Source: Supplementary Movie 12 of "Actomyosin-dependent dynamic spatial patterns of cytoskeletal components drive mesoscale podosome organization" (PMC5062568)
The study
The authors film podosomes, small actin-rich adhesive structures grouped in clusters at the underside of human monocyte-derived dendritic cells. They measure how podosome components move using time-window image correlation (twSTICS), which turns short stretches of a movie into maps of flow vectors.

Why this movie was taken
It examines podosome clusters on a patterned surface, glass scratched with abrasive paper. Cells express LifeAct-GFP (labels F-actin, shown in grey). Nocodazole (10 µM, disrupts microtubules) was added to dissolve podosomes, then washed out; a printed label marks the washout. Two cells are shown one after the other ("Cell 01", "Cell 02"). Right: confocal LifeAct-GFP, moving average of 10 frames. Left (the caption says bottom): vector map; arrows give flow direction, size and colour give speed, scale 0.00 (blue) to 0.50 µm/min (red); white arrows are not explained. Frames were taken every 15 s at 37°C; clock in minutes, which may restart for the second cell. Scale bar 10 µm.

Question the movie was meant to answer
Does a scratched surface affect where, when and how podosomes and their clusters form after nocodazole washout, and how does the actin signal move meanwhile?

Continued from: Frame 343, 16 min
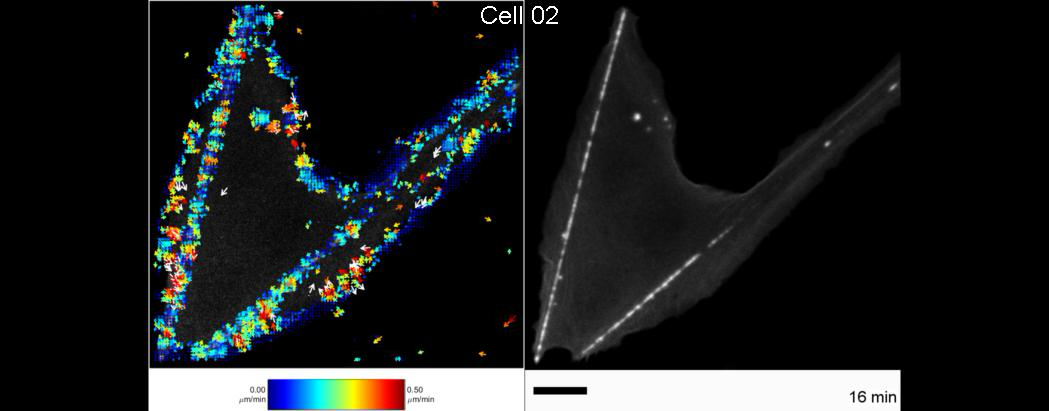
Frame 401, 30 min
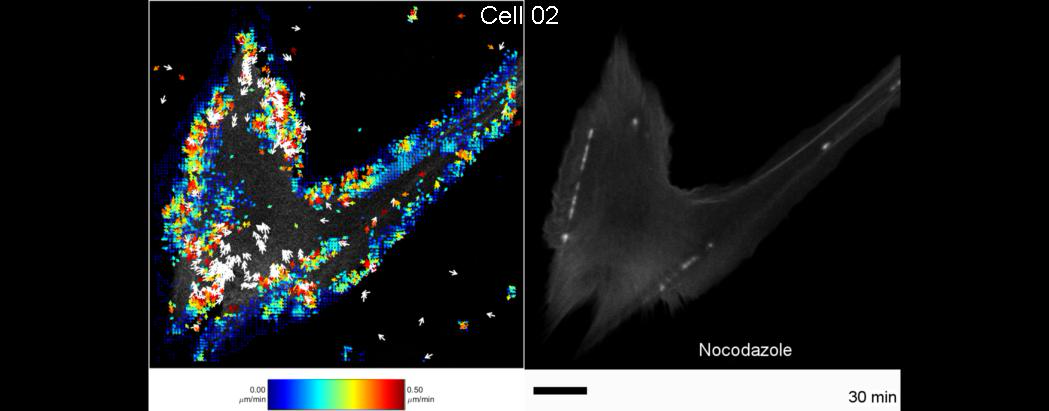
The second dendritic cell now dissolves its podosomes under nocodazole, mainly from the row ends inward. Before the drug label, which appears by 21 min, a gap of about 6–7 µm opens in the lower third of the left row at 18–20 min, so rows also lose podosomes without drug. By 30 min the left row drops from about 68 to 21 µm and the right from 37 to 13 µm. Remaining segments stay on their original axes, so cores probably disassemble in place rather than being pulled together. Most of the few free cores persist until about 28 min, and then all but one vanish, while mid-row cores last longer: scratches may delay loss here, but have not prevented most of it.

By 26 min, fast flow starts between the lower row ends, pointing into the cell, and extends deeper by 28 min, when it also appears at the upper tip. Fibrous actin replaces podosomes in both regions, the lower corner splits into spikes, the upper tip withdraws 4–5 µm, and a straight bundle strengthens along the arm. As in the first cell, this fits RhoA–myosin contraction after microtubule loss, spreading from the tips inward, though neither is imaged.

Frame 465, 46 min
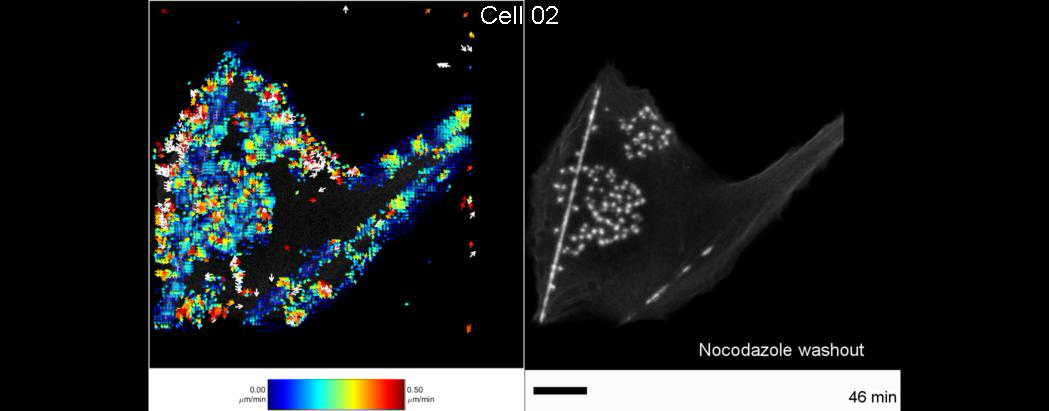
The dendritic cell rebuilds podosomes from a surviving row, much sooner than the first cell rebuilt a lasting one. The left row never dissolves fully: a dimming, segmented remnant remains at washout at 33 min, so recovery here is partly regrowth.

The remnant starts to brighten by 34–35 min, within about two minutes of the label. By 36 min its gaps are filled and it is dense, then it lengthens on its axis from about 20 to 42 µm by 41 min, too fast for transport at the mapped speeds and consistent with serial core nucleation along a scratch. The first free cores appear about 4 µm away at 34–35 min, as the row brightens, so the row does not clearly lead. They grow into a cluster reaching the row; a second group forms near the concave margin. Together the free cores reach roughly 70, more than before the drug, so scratch dominance in this cell was not fixed. The right row, of which a few spots also survived, recovers only as segments, though part of it may lie outside the field, which is cropped from 35 min.

Fast flow along the lower margin peaks at 36 min then weakens as spikes smooth and fibrous actin fades, fitting relaxing contractility. The cluster later spreads, with mixed, slower flow inside.

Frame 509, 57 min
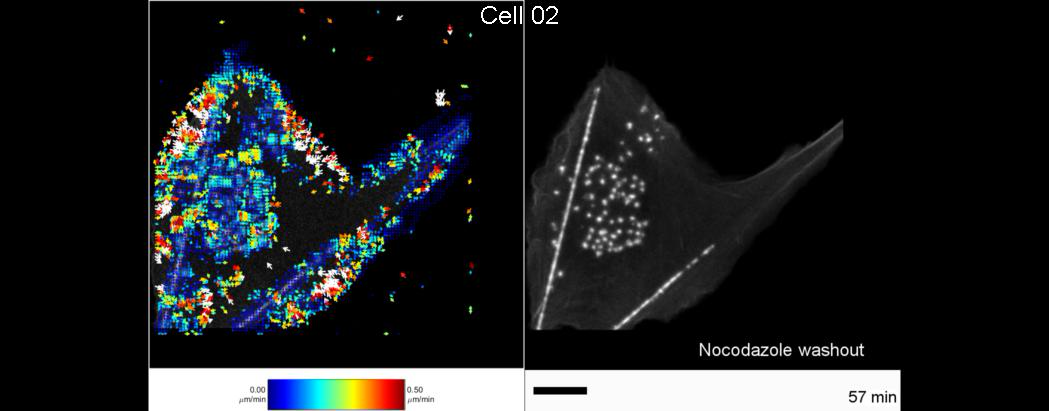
The dendritic cell now adds podosomes to the rows while one free group shrinks, about 24 minutes after washout. The right row, still in segments at 46 min, fills most of its gaps by about 50 min and gains several micrometres at its lower end, becoming an almost continuous line of about 24 µm that reaches the field edge. Refilling on the same axis again suggests a scratch templating new cores. The left row stays nearly complete.

Free cores fare unevenly: the group near the concave margin drops from about 22 to about 11, mostly after 50 min, while the central cluster keeps roughly 45–50 cores and a similar area, their spacing widening slightly from about 1.35 to 1.5 µm. Local imbalance in turnover, perhaps with competition for shared components, would explain this; global dissolution would not.

Flow becomes slow along both rows and in much of the cluster, as expected of anchored cores turning over in place. Fast flow persists at the margins, often inward, as the left edge changes from fibrous to ruffled and the lower-right lamella bulges outward, fitting continued protrusion with retrograde flow.

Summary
Podosome cores are F-actin columns, known from other work to be built by Arp2/3, surrounded by integrin adhesions and linked by actin filaments (PMC6113363). In these dendritic cells, cores turn over within persistent straight rows that probably mark scratches.

In Cell 01, nocodazole (from about 8 min) turned the lamella fibrous, drew fast inward flow toward the cluster and removed nearly all podosomes by 32 min. This fits RhoA–myosin contraction, though neither was imaged. After washout (about 32 min) the cell first spread and ruffled, while a few short-lived spots appeared on a lost row's axis (34–41 min). A lasting row then began there at 43–44 min, reached about 15 µm by 47 min, and gained roughly 50 free cores around it. More rows followed by 51 min, then remodelling until 68 min.

Cell 02 began with two long rows and few free cores. Nocodazole (from 21 min) eroded both rows mainly from their ends, but the left kept a remnant. After washout (33 min) this remnant brightened by 35 min and regrew by 41 min, a free cluster formed, and the right row partly refilled by 57 min. The clock probably skips a minute or two at joins in each recording (22 and 45 min in Cell 01; 22 and 35 min in Cell 02), so delays across them are minimum values.

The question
Partly answered. Scratches clearly appear to affect where podosomes form: rows returned on nearly their former axes in both cells. In Cell 01 the main and middle rows lay 6.1 µm apart both at 8 min and at 60 min, as expected of fixed lines. The study's Movie 11, which begins about 15 min earlier with the same cell, shows its untreated cluster relocating while the rows stay on these lines, and Movie 2 shows rows parallel to visible scratches. Cell 01 also suggests order: aligned spots and then a row preceded the cluster (34–47 min). Cell 02 weakens this as a general order, because its row survived and free cores arose micrometres away as it brightened. Earlier recovery is not shown: on unscratched glass (Movie 9) podosome numbers began rising about 12–14 min after the washout label, close to Cell 01's 11 min for a lasting row, but these are single cells. Actin moved slowly along mature rows, faster around the expanding cluster (47 min) and fast, often inward, at edges, favouring local assembly over transport along rows.

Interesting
First, Cell 02's left row grew as its right row shrank before the drug, keeping their combined length near 100 µm and their summed LifeAct signal within about 10% until 16 min. The rows may compete for limited components. Confidence is low, because this is one cell. Removing one row by laser and measuring the other would test it.

Second, Cell 01 lost nearly all its podosomes and took about 11 min to start a lasting row, although brief spots formed on that axis within 3 min. Cell 02's remnant was dense about 3 min after washout by the clock, perhaps 4–5 min in reality. Assembly can thus begin early in both, and surviving cores or adhesions may help it persist. Confidence is low. Varying the nocodazole dose while imaging vinculin and microtubules would relate remnants to delay.

Third, Cell 01's main row lost a segment at 52 min and refilled it by 58 min on the same axis. Scratches may store position, through shape or retained adhesions, without stabilising individual cores. I am fairly confident of local templating but not of its cause. Microfabricated grooves, compared with flat printed adhesive lines and combined with LifeAct and integrin imaging, would separate the two.

